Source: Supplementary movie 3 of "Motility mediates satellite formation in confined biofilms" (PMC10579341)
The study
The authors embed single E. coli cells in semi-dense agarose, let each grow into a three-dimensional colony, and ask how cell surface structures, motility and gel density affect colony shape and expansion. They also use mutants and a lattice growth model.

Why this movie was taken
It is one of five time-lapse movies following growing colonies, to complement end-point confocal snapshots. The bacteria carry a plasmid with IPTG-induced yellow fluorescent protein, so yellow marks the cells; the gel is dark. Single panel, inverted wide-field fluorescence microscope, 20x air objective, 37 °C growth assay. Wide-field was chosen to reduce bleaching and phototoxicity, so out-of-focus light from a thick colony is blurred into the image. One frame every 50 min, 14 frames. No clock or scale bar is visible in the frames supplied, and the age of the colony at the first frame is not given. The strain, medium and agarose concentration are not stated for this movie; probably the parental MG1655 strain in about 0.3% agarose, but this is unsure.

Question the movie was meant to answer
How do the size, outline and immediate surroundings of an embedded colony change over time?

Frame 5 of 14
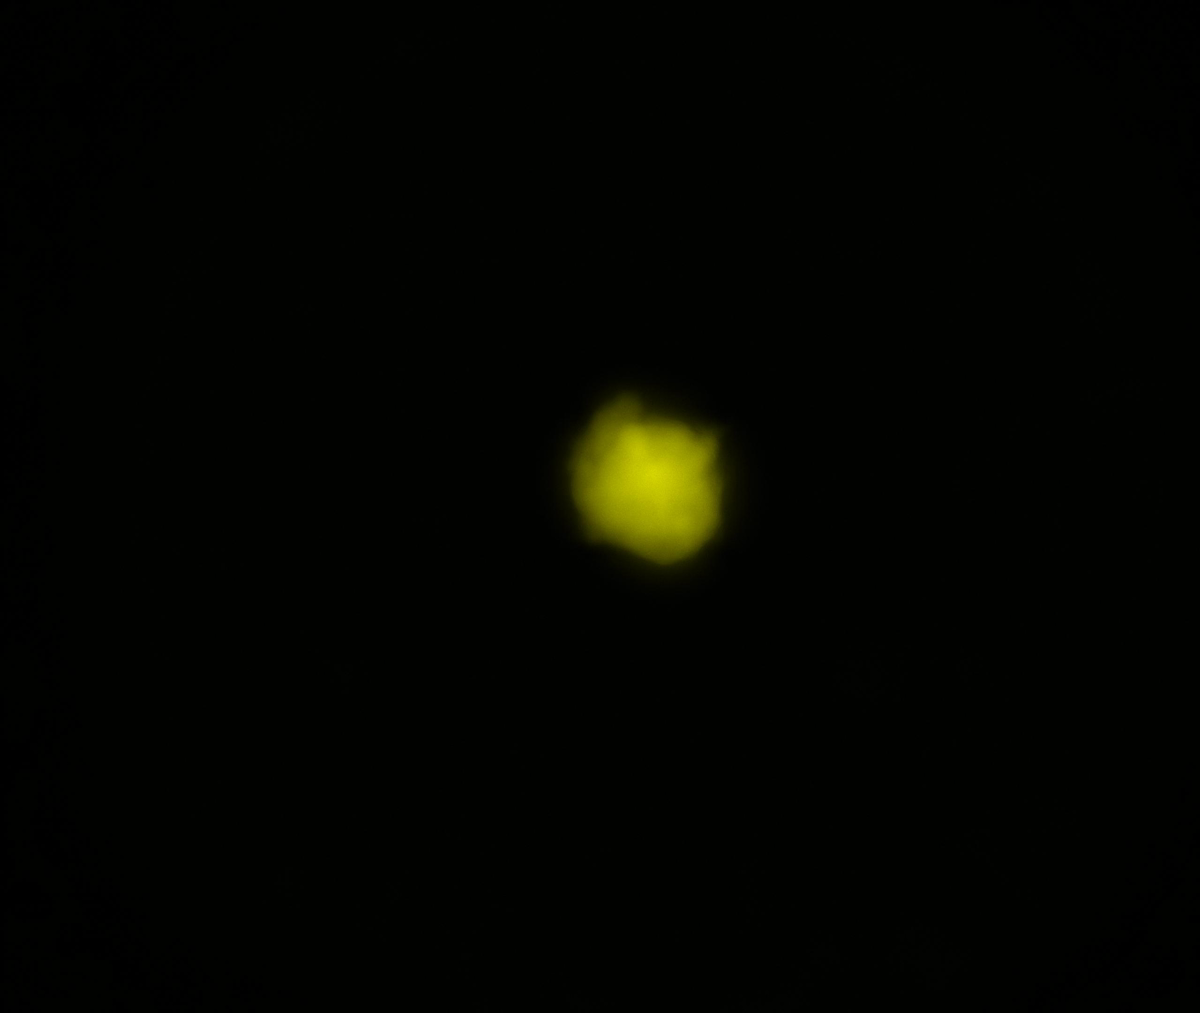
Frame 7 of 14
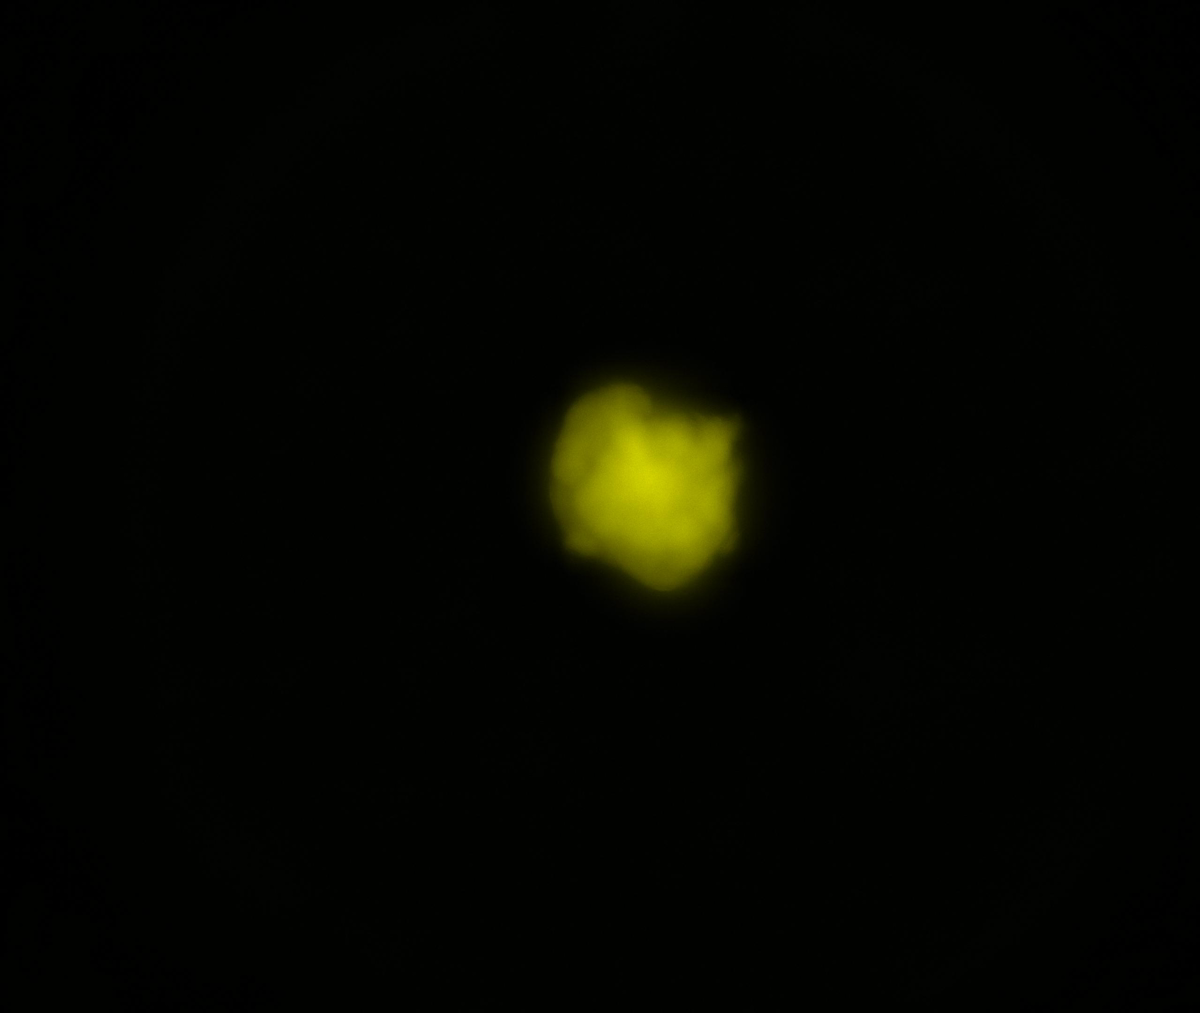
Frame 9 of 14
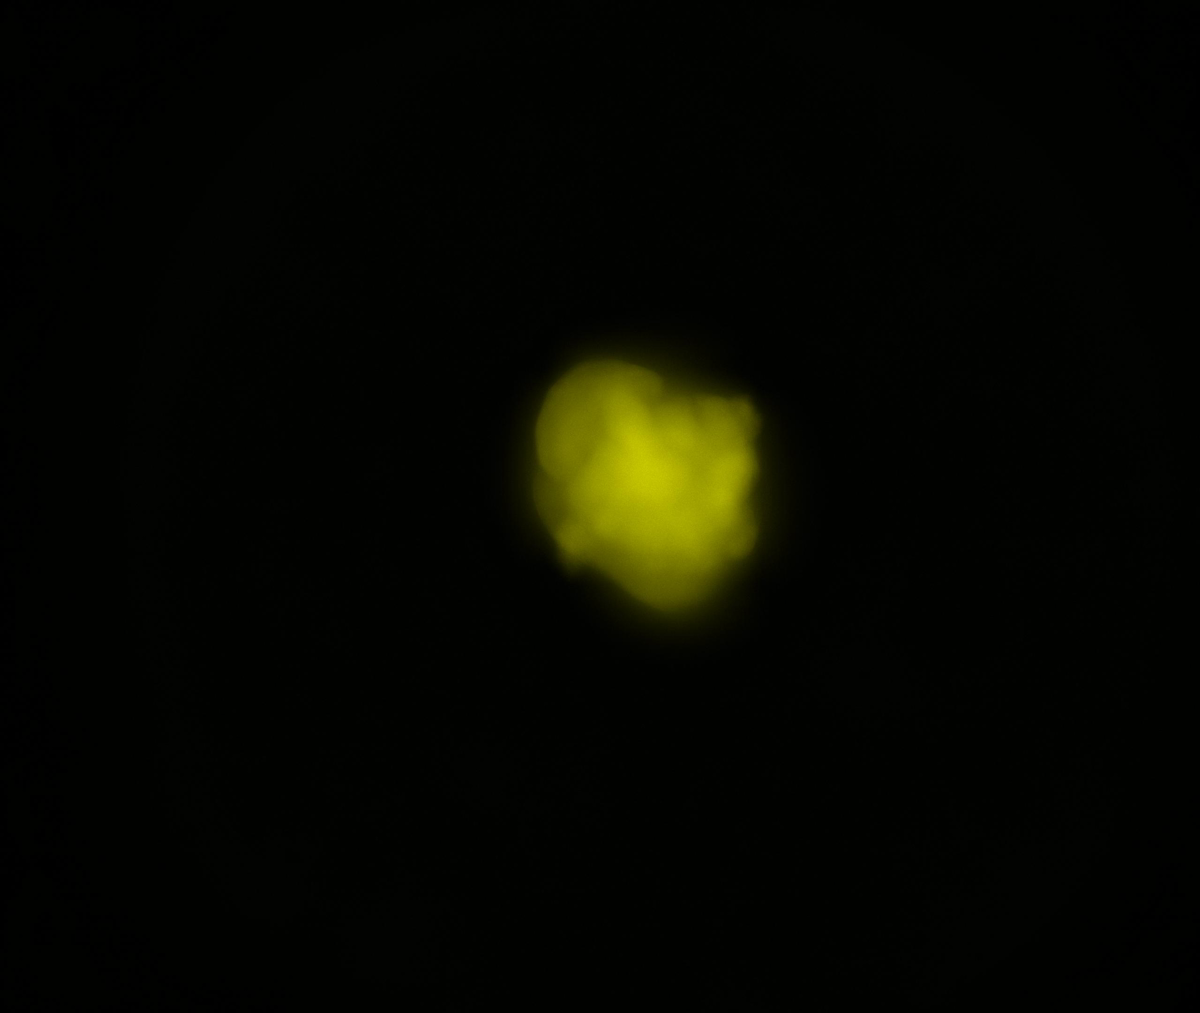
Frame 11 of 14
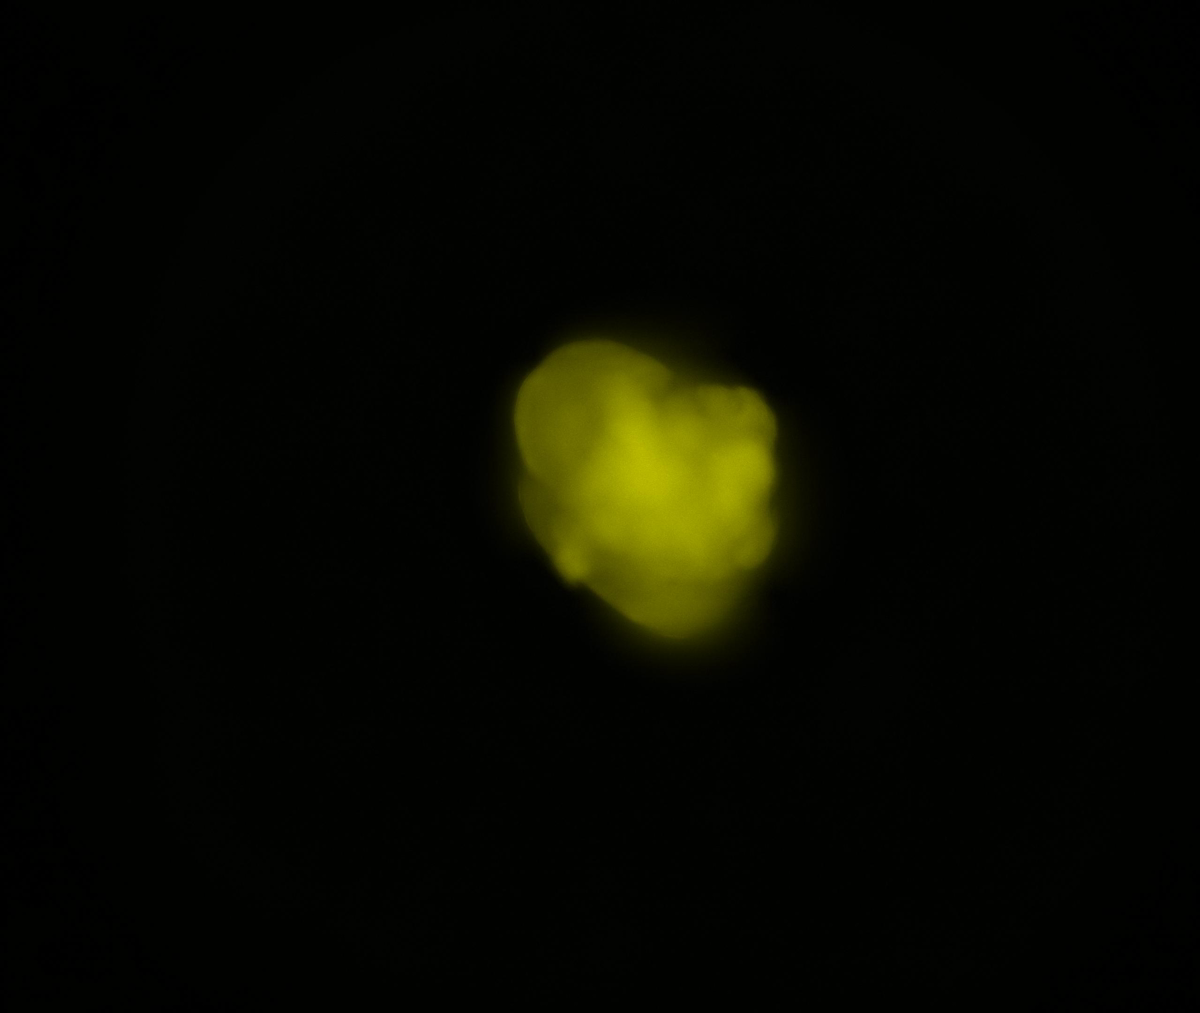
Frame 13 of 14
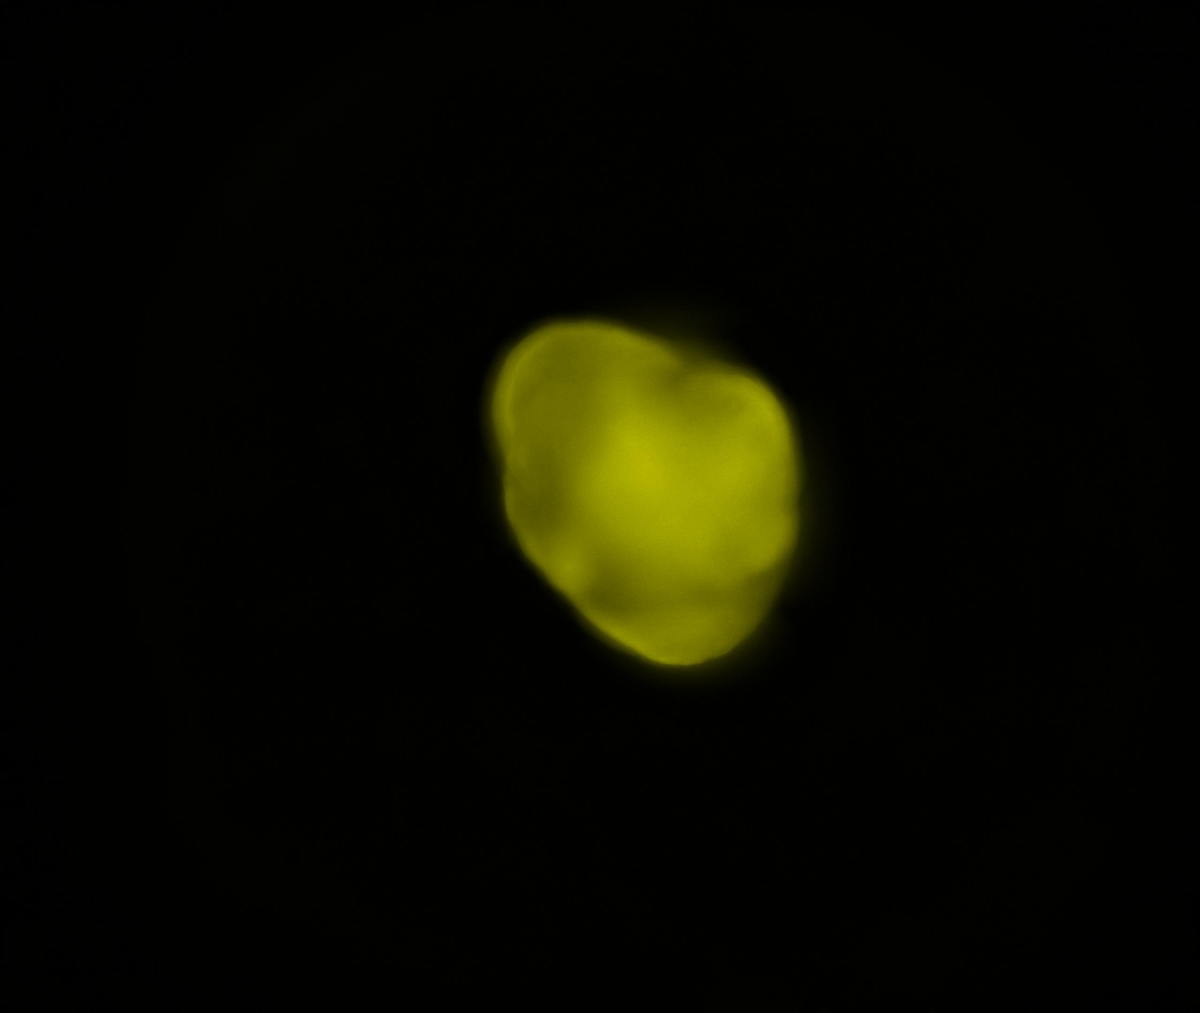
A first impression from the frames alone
The bright core keeps an almost fixed footprint on this side while weaker lobes do the later spreading. Frames: the outer edge on the shoulder side moves far outward, but the step from bright core to weaker lobe stays near the place where the colony edge lay at about 150-200 min. Inference: the first compact mass may have stopped widening here, so later area is added by shallower lobes, and the bright border is a fossil of an earlier outline. Volume would then rise more slowly than the notes' 'if depth follows width' estimates, and the steady front would not mean steady 3D expansion. Alternative: the core simply sums more out-of-focus light, with a fixed optical border.

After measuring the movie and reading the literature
Bright colony core stays put as lobes spread
In one filmed E. coli colony in gel (1 of 5 films), the edge of the bright centre stays, on one half, close to where the colony's outer edge was early in the film while dimmer lobes spread far beyond it; whether those lobes are thin was not measured.

Not tested: nobody has measured lobe depth in this colony, and the pattern is in 1 of 5 movies. The claim below is limited to that colony.

A single E. coli colony grows in gel from a small ball to a lobed mass. On its left and lower-left half the outer edge moves far out while the step from bright core to dimmer lobe hardly moves. Of 18 sectors with a measurable step, 12 adjoining ones have steps moving at -0.04 to 0.34 of the outer-edge speed. At 135 degrees the step stays within 50-69 px while the edge goes from 65 to 203 px. A half-height measure agrees. Most right-side steps move outward, so the method can see motion. Drift and saturation are excluded.

Is the border an old outline? On the lower-left flank, yes to within 2 px of the frame 5 edge. On the shoulder, the side named by the reader, it begins on the frame 4 edge but creeps 13 px beyond it, and its shape no longer matches. The bright area also grows on both halves. The core is therefore slow there rather than frozen. Lobes begin early: a faint skirt is present in frames 2-4.

Mechanism is inferred. Radius rises linearly, as expected for growth at the periphery, and the source and a follow-up study describe a quiescent region behind the front. An inner landmark that barely moves is then ordinary. That it stays visible suggests lobes thinner than the core: toy lobes as deep as wide erase the step, and lobe/core brightness hardly rose as lobes widened. Two results cut against the simplest version. Thin lobes on the core midplane put the toy step well inside the true edge; only off-plane lobes, or older cells with more YFP, put it where the movie has it. And brightness is not thickness in these films: movie 2 darkens inside and movie 4 gains a bright rim. Core and lobes thickening together is also possible. So the reader's volume conclusion remains a hint, about 30% likely.

Repeatability is weak: isolated sectors in movies 1 and 5, no arc in any of four. The paper's figures show lobed colonies at end point but none shows this border or this colony over time. I rate it a real observation, a new example of peripheral growth around an older core. A depth series of lobed colonies would decide whether lobes are thin.

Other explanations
1. Older core cells brighter in YFP, lobes deep: 25%. For: toy step at 54-58 px, right place. Against: toy lobe/core ratio triples (0.20 to 0.60); the movie's rises by about a quarter. With attenuation the ratio flattens but the step finally jumps inward (H).
2. Core and lobes thicken in proportion: 20%. For: fixed step and ratio plateau, the same as thin lobes (E). Against: the toy step is at 40-44 px, inside the true edge, as for midplane thin lobes. One focal plane cannot settle it.
3. Purely optical border without an old edge: 5%. Toy isotropic sphere and attenuated deep lobe give no stationary step (A and G; A's late 112 px hit is box clipping), and round movie 4 shows none over an arc.
4. Drift, gain or saturation: excluded.
The remaining 10% is unassigned.

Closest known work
Nearest opened: PMC10958774, E. coli colonies in soft agar: linear radial growth from an outer layer (about 25 cells at the faster rate) and a quiescent region behind it. Same growth mode; it follows surface sectors from multi-cell beads, not a buried border. Left as new: the direct view, in 1 colony, of an old outline that remains visible on one half while lobes pass beyond it.
PMC10579341 (opened, source): quiescent interior, merging satellites, lobed and oblate colonies; no buried outline.
PMC4208374 (opened in passages): gel mechanics and the flat-to-3D switch in E. coli microcolonies at a surface; other geometry and stage.
PMC12106844 (abstract only): surface colonies keep linear radial expansion while vertical growth slows; the same caution about width and depth, not embedded.
The search was limited to open-access titles and abstracts, so absence is weak evidence.

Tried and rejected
Integrated intensity as volume: rejected, gain and background change between frames and movies 2 and 4 show intensity is not thickness. Texture tracking: inconclusive. In the main movie interior patches moved little (r 57 to 69 px while R grew 1.83-fold), but in other movies the same tracker gave near-proportional outward motion, likely from edge gradients, so it is used neither way. High-pass pictures: edges dominate. Bright-core area: grows on both halves, so it does not support a strictly frozen core. Shape match on the shoulder: failed. My earlier statement that the border lies on the frame 3-4 outline all along the arc was too strong; late frames fit frame 5 on the flank. First script failed on an import.

